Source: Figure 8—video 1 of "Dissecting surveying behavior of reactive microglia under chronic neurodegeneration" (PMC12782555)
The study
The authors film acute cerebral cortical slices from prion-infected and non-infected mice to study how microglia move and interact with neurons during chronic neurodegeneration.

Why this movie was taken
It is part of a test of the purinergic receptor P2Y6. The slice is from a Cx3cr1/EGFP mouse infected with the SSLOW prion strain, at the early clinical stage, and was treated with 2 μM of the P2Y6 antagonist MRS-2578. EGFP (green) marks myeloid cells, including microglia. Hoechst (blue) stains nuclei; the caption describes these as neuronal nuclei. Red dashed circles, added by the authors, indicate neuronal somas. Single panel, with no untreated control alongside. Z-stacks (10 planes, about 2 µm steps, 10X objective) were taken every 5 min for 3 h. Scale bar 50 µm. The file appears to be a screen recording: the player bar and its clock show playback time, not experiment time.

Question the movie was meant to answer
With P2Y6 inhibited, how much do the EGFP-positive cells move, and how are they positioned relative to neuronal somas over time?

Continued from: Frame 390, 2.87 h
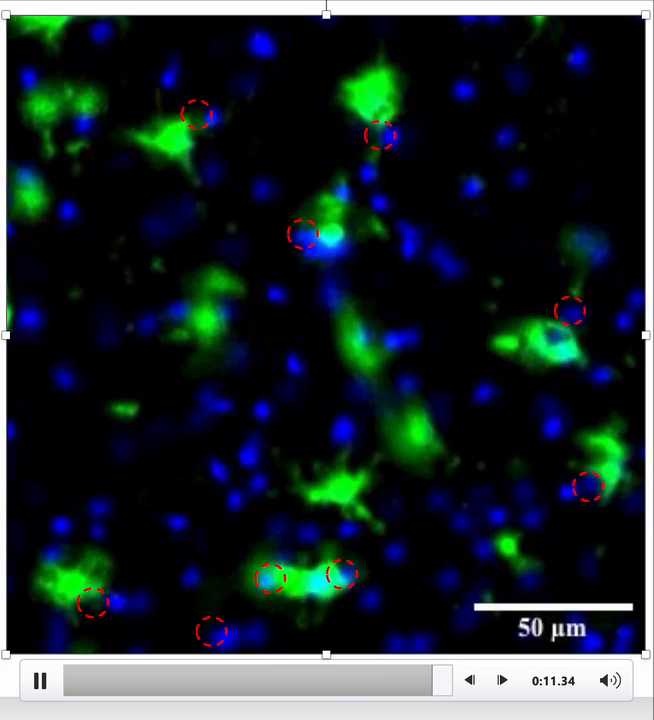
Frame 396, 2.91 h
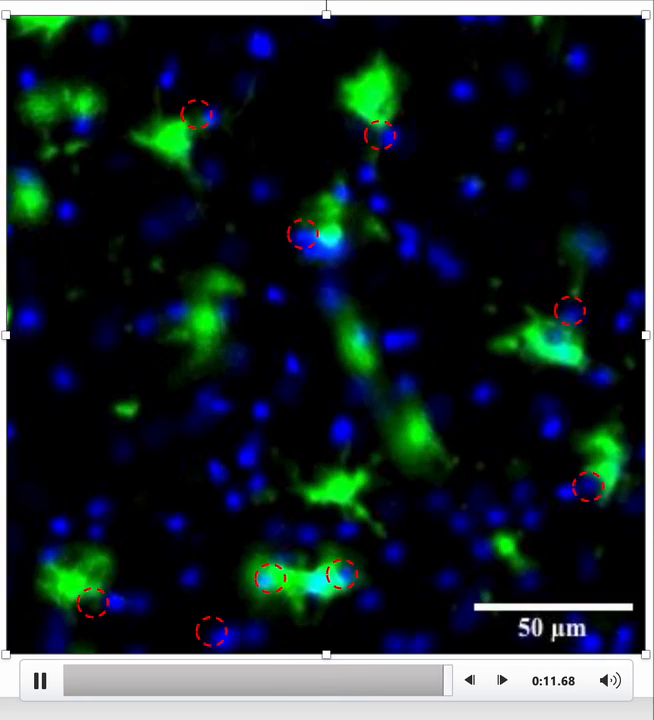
With P2Y6 blocked, the microglia are still reversing their shape changes near the end of the recording, in what is probably one 5-min step. The cell facing the far-side soma pulls in its gapped veil: the EGFP-rich lobe at its tip dims and narrows into a tapered arm, while a thin spike sprouts from the edge nearest the circled soma. Actin-driven retraction in one place and protrusion in another would explain this.

Its EGFP rim also opens again toward that soma, leaving a shallow notch, so the tightening one step earlier was not sustained. Repeated opening favours cytoplasm flexing around a fold or neighbouring structure over a sealed phagosome, though depth overlap still cannot be excluded.

The two-lobed mass thins along its upper middle and spreads a veil below, yet keeps both somas. The lower-left corner cell's upper lobe curls into a clearer loop. Bodies stay put in this step, so the change is at the margins.

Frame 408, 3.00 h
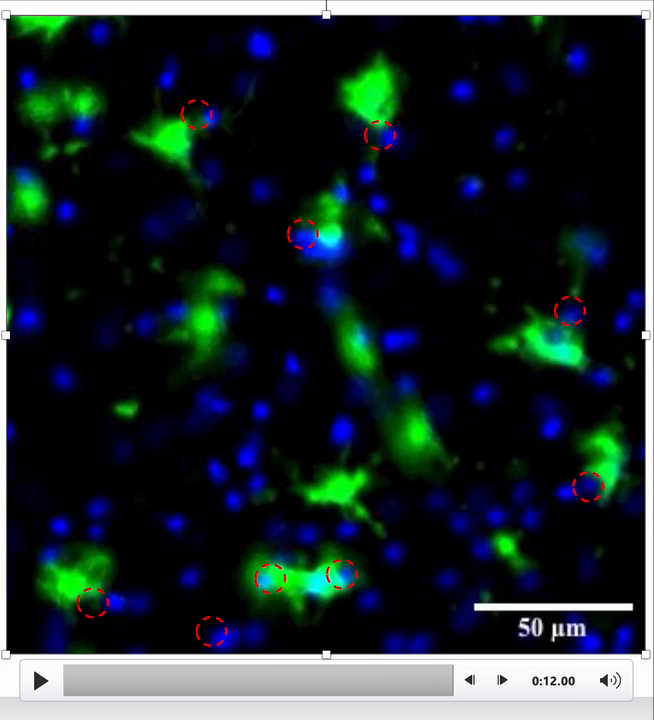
The microglia show no new behaviour here: the player runs from 0:11.68 to its end at 0:12.00 while the last time point is held, so every EGFP-positive margin and Hoechst-stained nucleus keeps its outline. This is not late arrest by MRS-2578.

Over the whole recording with P2Y6 blocked, the microglia reshaped their margins within 5-10 min, probably through actin turnover, and some moved their bodies. One cell left the bottom circled soma within about 25 min and by about 75 min had joined the microglion at the two-soma pair, so soma-to-soma travel occurred. The upper, upper-left and lower-left cells loosened their contacts, while both somas of the pair stayed covered and the middle, lower-right and far-side cells still bordered theirs. Nuclei end about 3 µm off-centre in the fixed circles, so overlap with a circle alone does not prove contact. The far-side cell's hollow ends open, with no engulfment shown. Motility therefore persists under the antagonist, but whether P2Y6 normally speeds it or promotes soma contact needs the untreated slices.

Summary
Reactive microglia patrol prion-infected cortex by remodelling actin-rich margins and moving their bodies, while uridine nucleotides from stressed neurons can signal through P2Y6, blocked here. Times follow the player clock. At the start, swollen EGFP-positive cells touch or overlap most of the nine circled somas. Veils, arms and lobes change within 5 min. The cell on the bottom soma leaves it by about 25 min, crawls toward the two-soma pair and by about 75 min has drawn in its tail there, so one two-lobed EGFP mass now covers both somas. The uncircled cell above that pair shifts its centre of EGFP about 15 µm by 1.8 h, and the upper, upper-left and lower-left cells shift about 12-16 µm, far beyond the 3 µm slice drift, though part of this is veils retracting. From 2.75 to 2.9 h margins keep changing but bodies move little. Part of the middle cell's cytoplasm moves onto a second nucleus.

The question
The movie answers this in part. With P2Y6 inhibited, EGFP-positive cells remain clearly motile: margins change at every 5-min step and at least one whole cell travels between somas about 25 µm apart. Positions vary: both somas of the pair stay covered, the middle, lower-right and far-side somas stay bordered, contact loosens at the upper, upper-left and lower-left somas, and it is lost at the bottom one. Contact must be judged against nuclei, since they drift out of the fixed circles. Without a matched untreated slice the movie cannot show whether the drug changes speed or contact. In the study's other recordings, soma-to-soma movement appears both in an untreated early clinical slice and in a second inhibitor-treated one, and cell footprints keep a similar share of their area after 1 h (0.56 here and 0.45 in the second treated slice, against 0.46 and 0.52 in two untreated ones). These fields were chosen and magnified differently, so they suggest, but do not prove, that P2Y6 is not required. In fixed prion-infected brain, most enveloped neurons are only partly encircled (PMC11601909), in line with the partial contacts here.

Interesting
1. The bottom cell moves onto the two-soma pair: its rear advances about 15 µm in just over an hour as EGFP gathers around the pair's left soma. The transfer is clear; whether the two microglia only touch, overlap in depth or fuse is not. Sparse two-colour microglial labelling with membrane and nuclear tracking would separate these.

2. The far-side cell carries a hollow beside its circled soma that opens, fills and reopens from about 70 min on. Its Hoechst signal does not stand out from the diffuse signal over the cell, in a slice where Hoechst brightens throughout, so a nucleus inside is not shown. It may be a reversible cup, a vacuole, or cytoplasm bent around the unlabelled part of the neuron. High-resolution confocal stacks with neuronal membrane and lysosomal markers would test it.

3. The slender profile left of centre shortens from about 17 to 9 µm, mostly after 2.5 h, and the small branched cell near the scale bar becomes compact by about 2.5 h. Both brighten as they shorten, which favours contraction over loss of focus. Slice stress or a shift toward amoeboid form could explain this; deeper stacks with viability dye, comparing vehicle and drug, would help.

